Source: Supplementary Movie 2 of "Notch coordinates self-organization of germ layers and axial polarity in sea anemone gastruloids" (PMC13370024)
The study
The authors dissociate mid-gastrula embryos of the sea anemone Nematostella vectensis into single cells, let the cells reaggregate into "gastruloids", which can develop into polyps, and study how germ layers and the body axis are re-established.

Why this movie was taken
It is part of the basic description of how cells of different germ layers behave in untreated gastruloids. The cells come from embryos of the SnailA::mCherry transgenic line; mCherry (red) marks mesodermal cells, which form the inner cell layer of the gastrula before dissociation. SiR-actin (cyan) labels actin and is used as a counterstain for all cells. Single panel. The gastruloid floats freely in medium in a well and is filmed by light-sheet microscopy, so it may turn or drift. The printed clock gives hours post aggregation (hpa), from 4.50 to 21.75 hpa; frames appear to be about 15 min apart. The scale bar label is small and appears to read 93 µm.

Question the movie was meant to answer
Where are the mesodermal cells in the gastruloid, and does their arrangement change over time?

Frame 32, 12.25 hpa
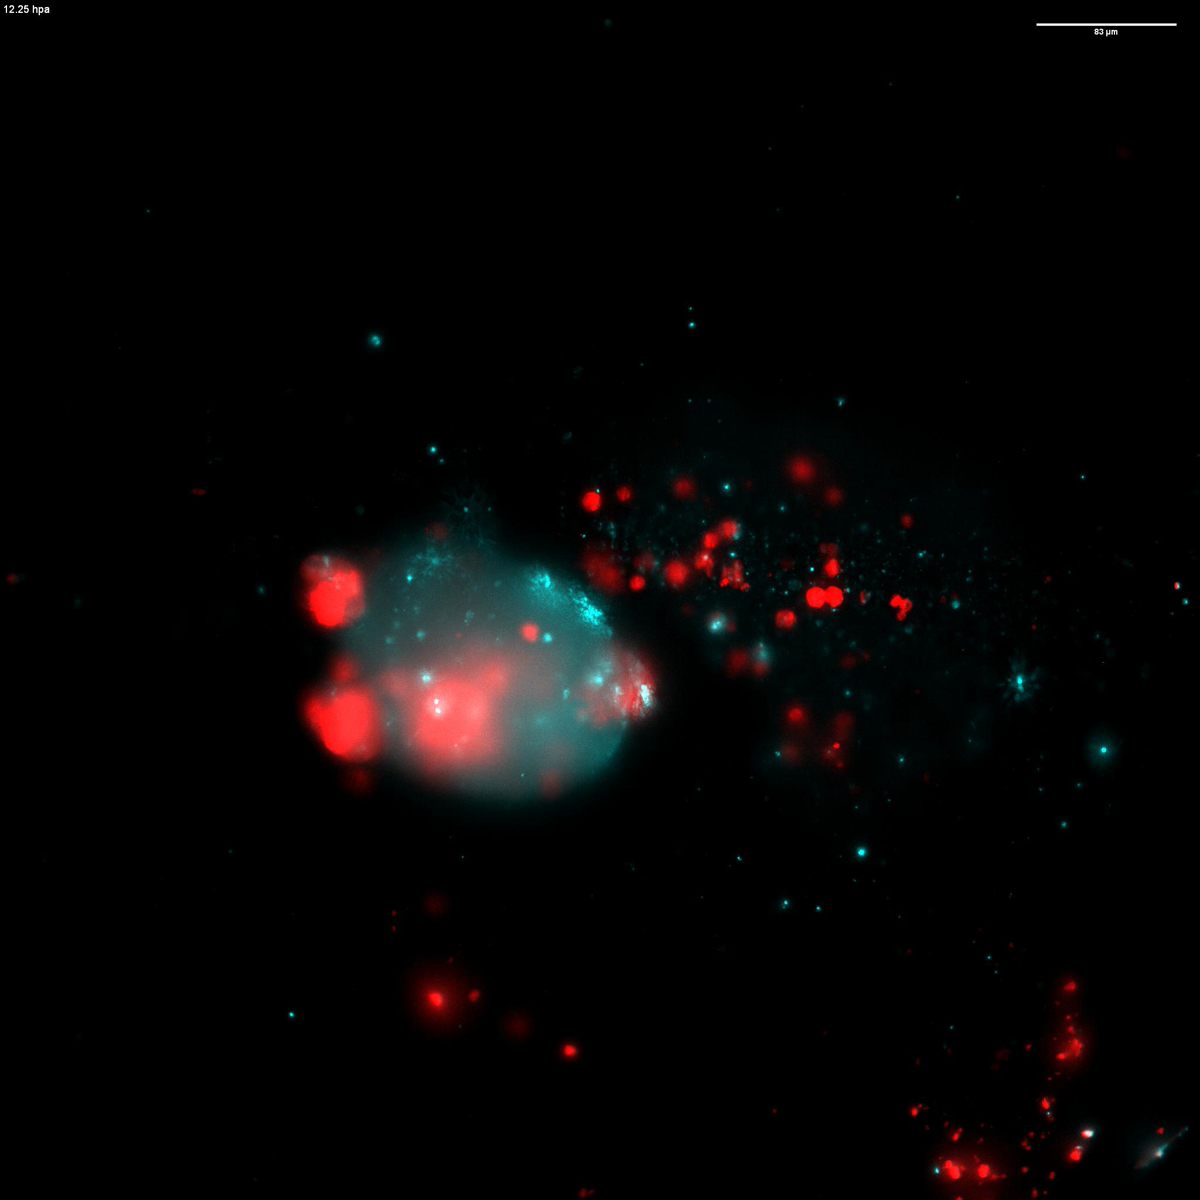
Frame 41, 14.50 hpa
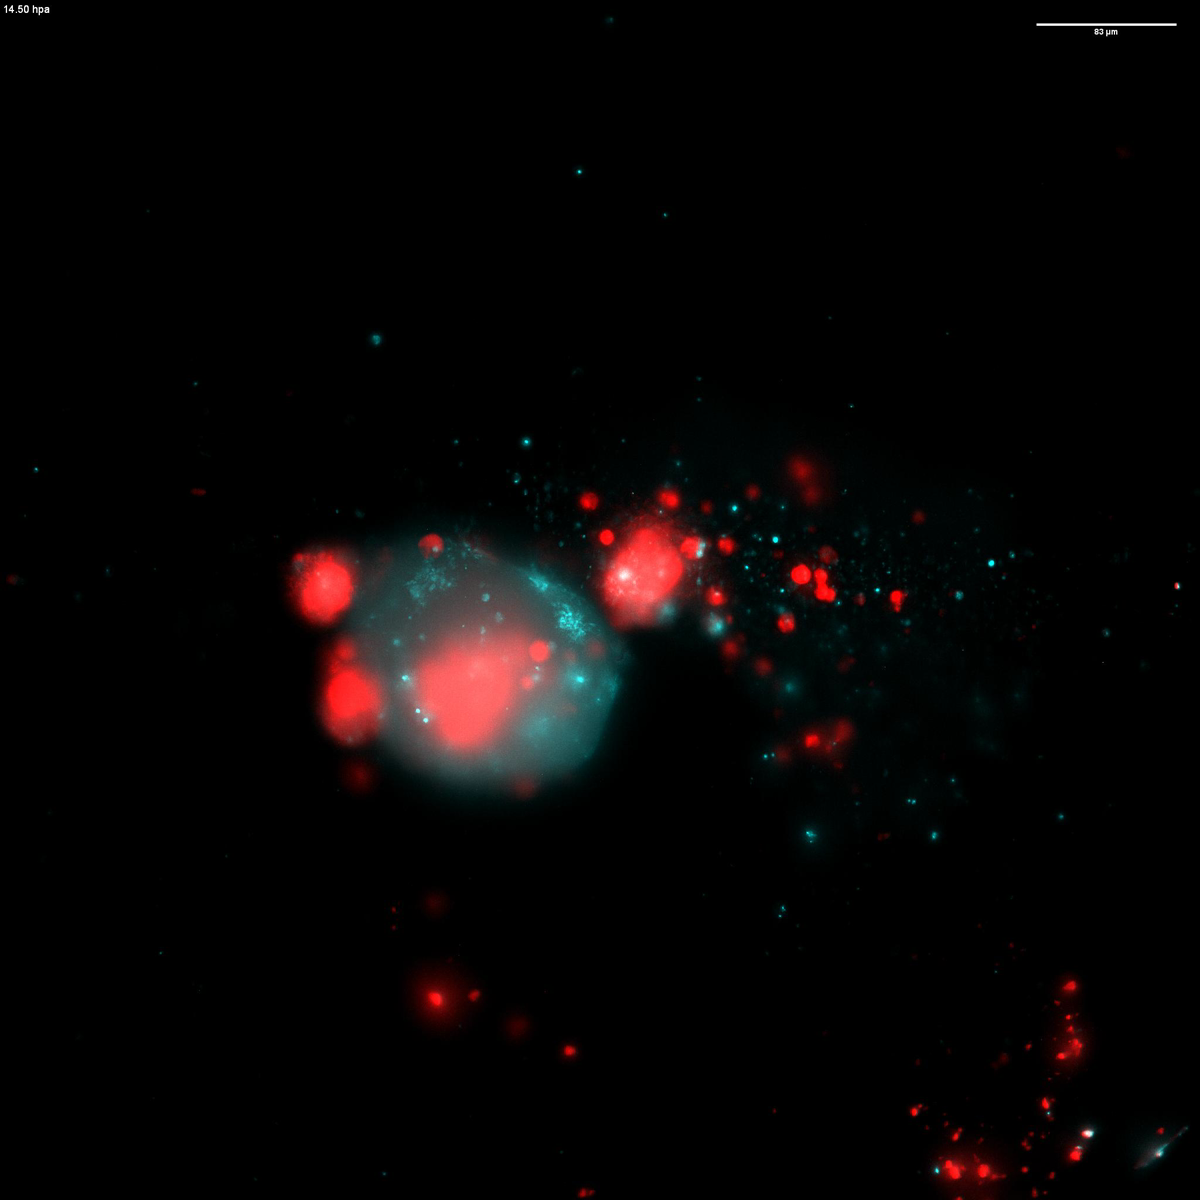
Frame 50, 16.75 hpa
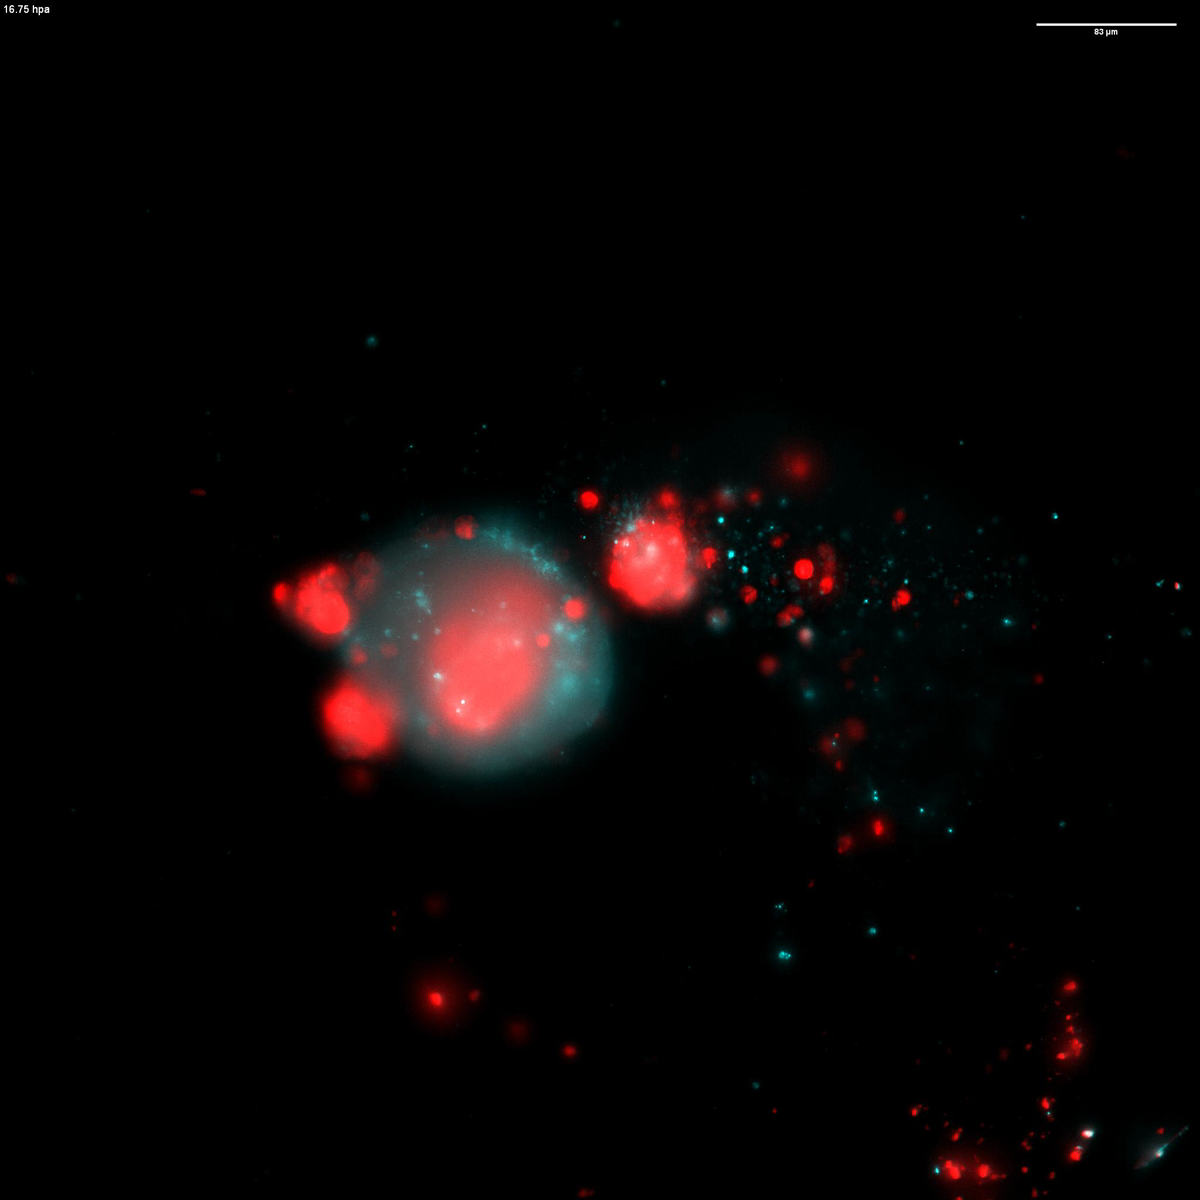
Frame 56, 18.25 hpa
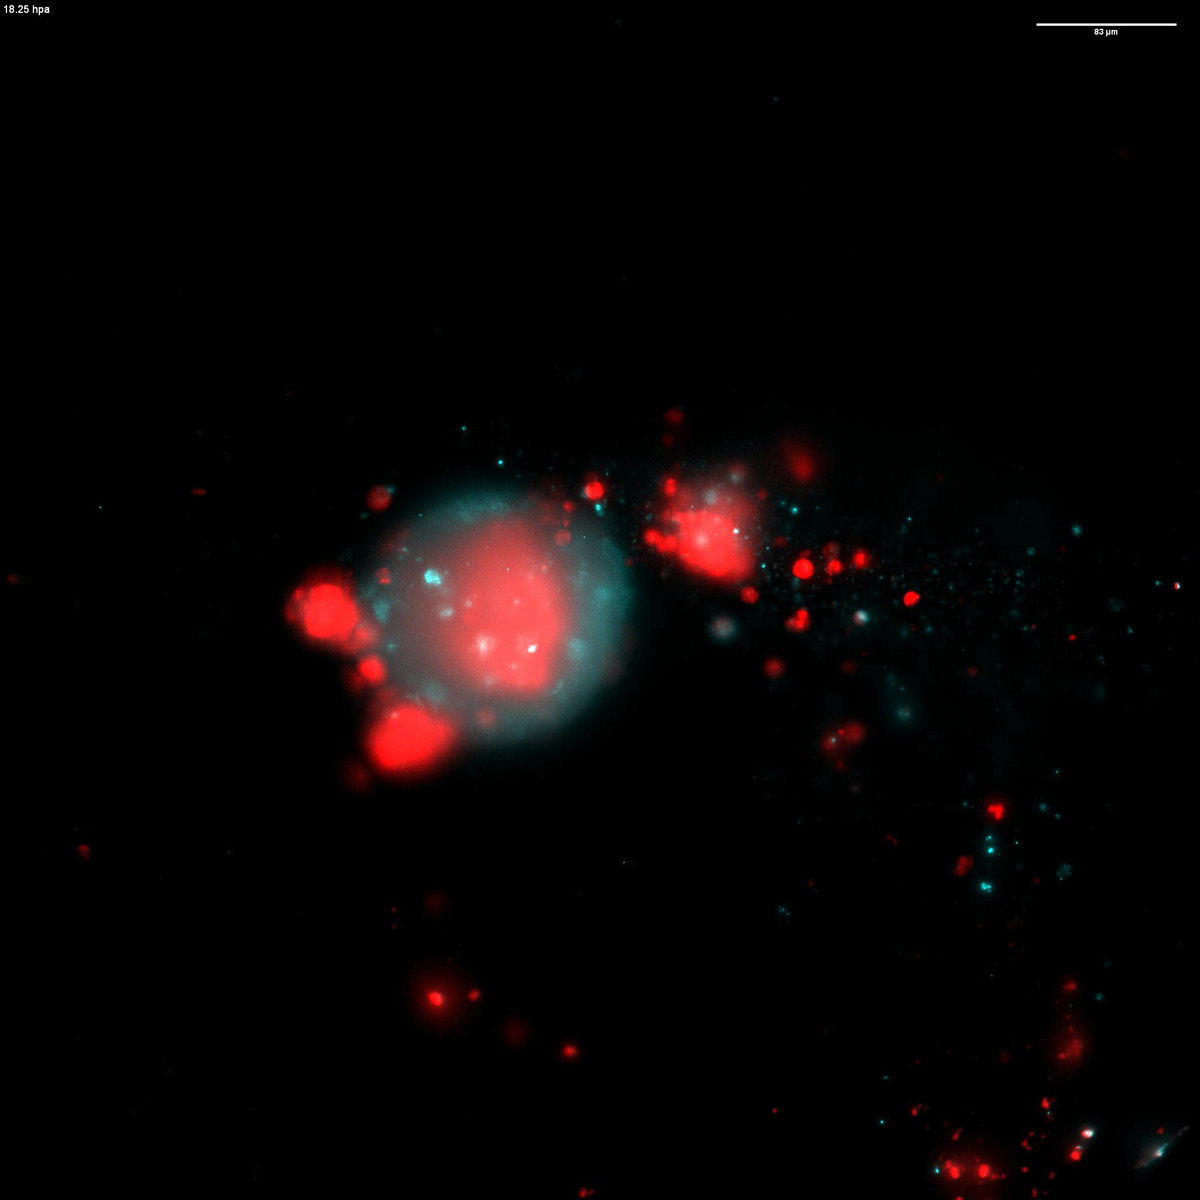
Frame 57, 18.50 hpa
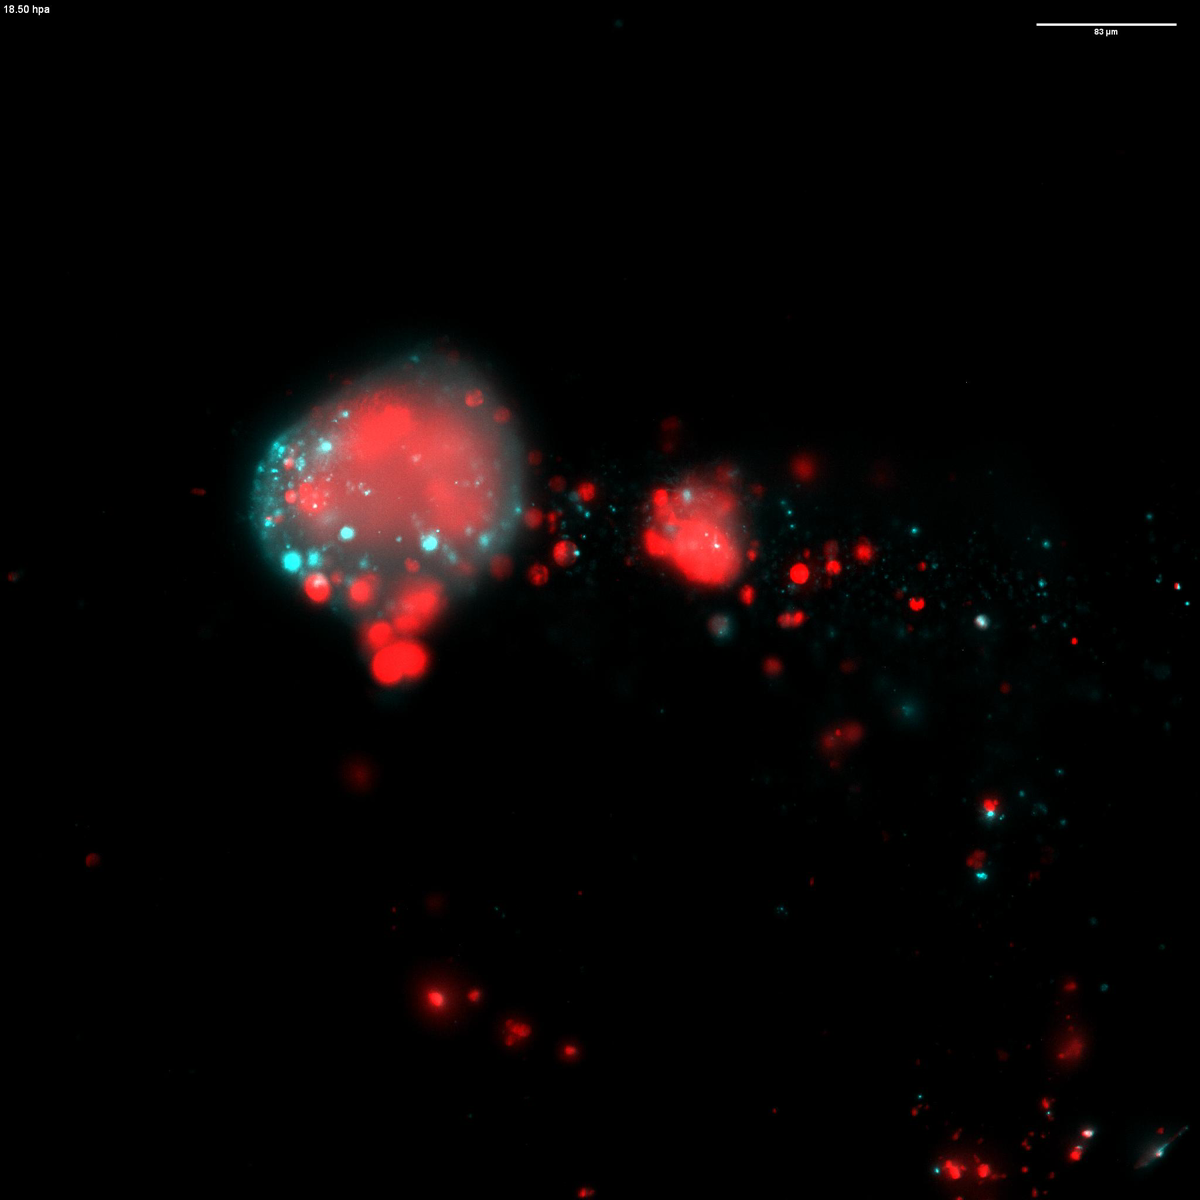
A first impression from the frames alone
A mesodermal group travels along the margin, rounds into a ball and leaves instead of being internalised. Seen: between about frames 30 and 38 this group moves along the margin, while neighbouring ectodermal actin patches barely follow. It then protrudes as a ball, and a dark gap opens after about 16 hpa. It remains compact and separate to the end, even after the body comes back against it around frames 63-64. A similar-sized group on another flank becomes enclosed over the same hours, so groups of the same origin have opposite fates. Inference: the group may be actively expelled, may have lost adhesion, or may have been left out when the outer epithelium closed. Its failure to rejoin on contact suggests that one or both surfaces had become non-adhesive by 20 hpa. Differential adhesion alone would predict engulfment on re-contact.

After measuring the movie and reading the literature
One inner-layer cell cluster leaves the gastruloid
In the one gastruloid filmed, a clump of future inner-layer cells slid round the edge, rounded up and came off while a sister clump was taken inside, and the authors already draw such released clumps in their summary figure.

When gastrula cells of Nematostella reaggregate, mesodermal cells gather in clumps on the surface, and usually one clump then moves inside. The question is what happens to a clump that does not. The answer here rests on one cluster in one gastruloid.

The observation holds. A red group with a bright actin spot sits at the lower right margin. Between frames 28 and 37 (11.25-13.5 hpa) its angle about the body centre goes from -29° to +24°. Most of this happens in frames 31-34, when the group moves 43° in 45 minutes while neighbouring actin, front actin and the two left clusters stay within about 4°. The same method recovers a synthetic turn exactly and picks up a real body turn earlier in the movie. A noisier actin measure drifted in the ball's direction, and a small shared rotation at frames 35-36 adds to the late travel. Depth was not measured.

The group then bulges out and becomes a ball about 70 µm across, which keeps its size to the end. Contact thins, and a dark gap is clear from about 17.25 hpa, later than the reader's 16 hpa. One lower cluster merges into the central red mass, and other clusters stay attached outside.

The interpretation is only partly supported. Being left out as the epithelium forms fits the paper's proposal that ingression may need incomplete epithelium. But attached clusters persist on the same body, and passive exclusion does not explain a fast slide. Expulsion has no direct evidence. Snagging on debris could contribute to the final separation, but not to most of the earlier travel. The re-contact argument is weak: the body touches the ball in three frames, frame 66 is hidden, and the body is moving. No marker of adhesion, junctions or death was imaged, so the cause is untested.

The outcome is already in the source paper. Fig. 7 draws compact mesodermal balls leaving at two stages, and Fig. 3L shows this very ball without comment. The text says unincorporated cells are expelled by an unknown mechanism. I did not find the slide, its timing or the lack of rejoining described. No closer paper appeared in the searches; the earlier aggregate study could not be read.

The other movies cannot test repetition. Useful next steps are counting released clusters per gastruloid and staining them for death and cadherins.

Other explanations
1. Snagging or traction by the stationary debris field (about 20%). For: the ball comes to rest beside debris and debris cells cling to it; it drifts away from the body at frames 52-56. Against: most travel (frames 31-34) precedes its position in the debris, and it later leaves most of the debris.
2. Active expulsion (about 10%). For: the paper says unincorporated cells are expelled by an unknown mechanism. Against: no pushing force is seen and separation is slow. Not tested.
3. Apparent travel from body rotation or depth (about 5% for the whole effect). Against: three body regions stay within about 4° while the ball moves 43°, and a real gap opens later. For: a small late part is shared rotation, and depth is unmeasured.
4. Dead cells or debris being shed (about 5%). Against: it starts on the body as a cluster and keeps its size and mCherry for 9 h. No death marker, so not excluded.
5. The claim that failure to rejoin shows non-adhesive surfaces: not supported. Contact is seen in three frames (under an hour), the body was moving, and frame 66 is hidden.

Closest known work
PMC13370024 (source; the only paper opened): same phenomenon drawn in Fig. 7 and visible in Fig. 3L; it gives no time course, count or mechanism for released clusters. What is left as new is the surface slide and its timing, in one gastruloid.
Search openings only, not opened: PMC12381260 (germ layer segregation in intact Nematostella embryos; no cluster loss mentioned); PMC5450835 (zebrafish progenitor segregation and tissue surface tension; sorting, no release); PMC3925315 (cadherin-deficient embryoid bodies; less adhesive cells envelop others); PMC9033300 (mouse gastruloid endoderm; collective movement, not shedding).
The earlier Nematostella aggregate study (reference 24) was not found by search and was not read.

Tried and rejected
Template tracking of the ball slipped onto other red signal and was dropped. The actin centroid of a check was too noisy as a rotation control and was replaced by sector correlation with synthetic and real-rotation controls. Automatic ball positions at frames 63-69 were read by eye instead. Brightness as a health measure was rejected because of saturation. Movie 3 was searched for detaching clusters without a clear case.

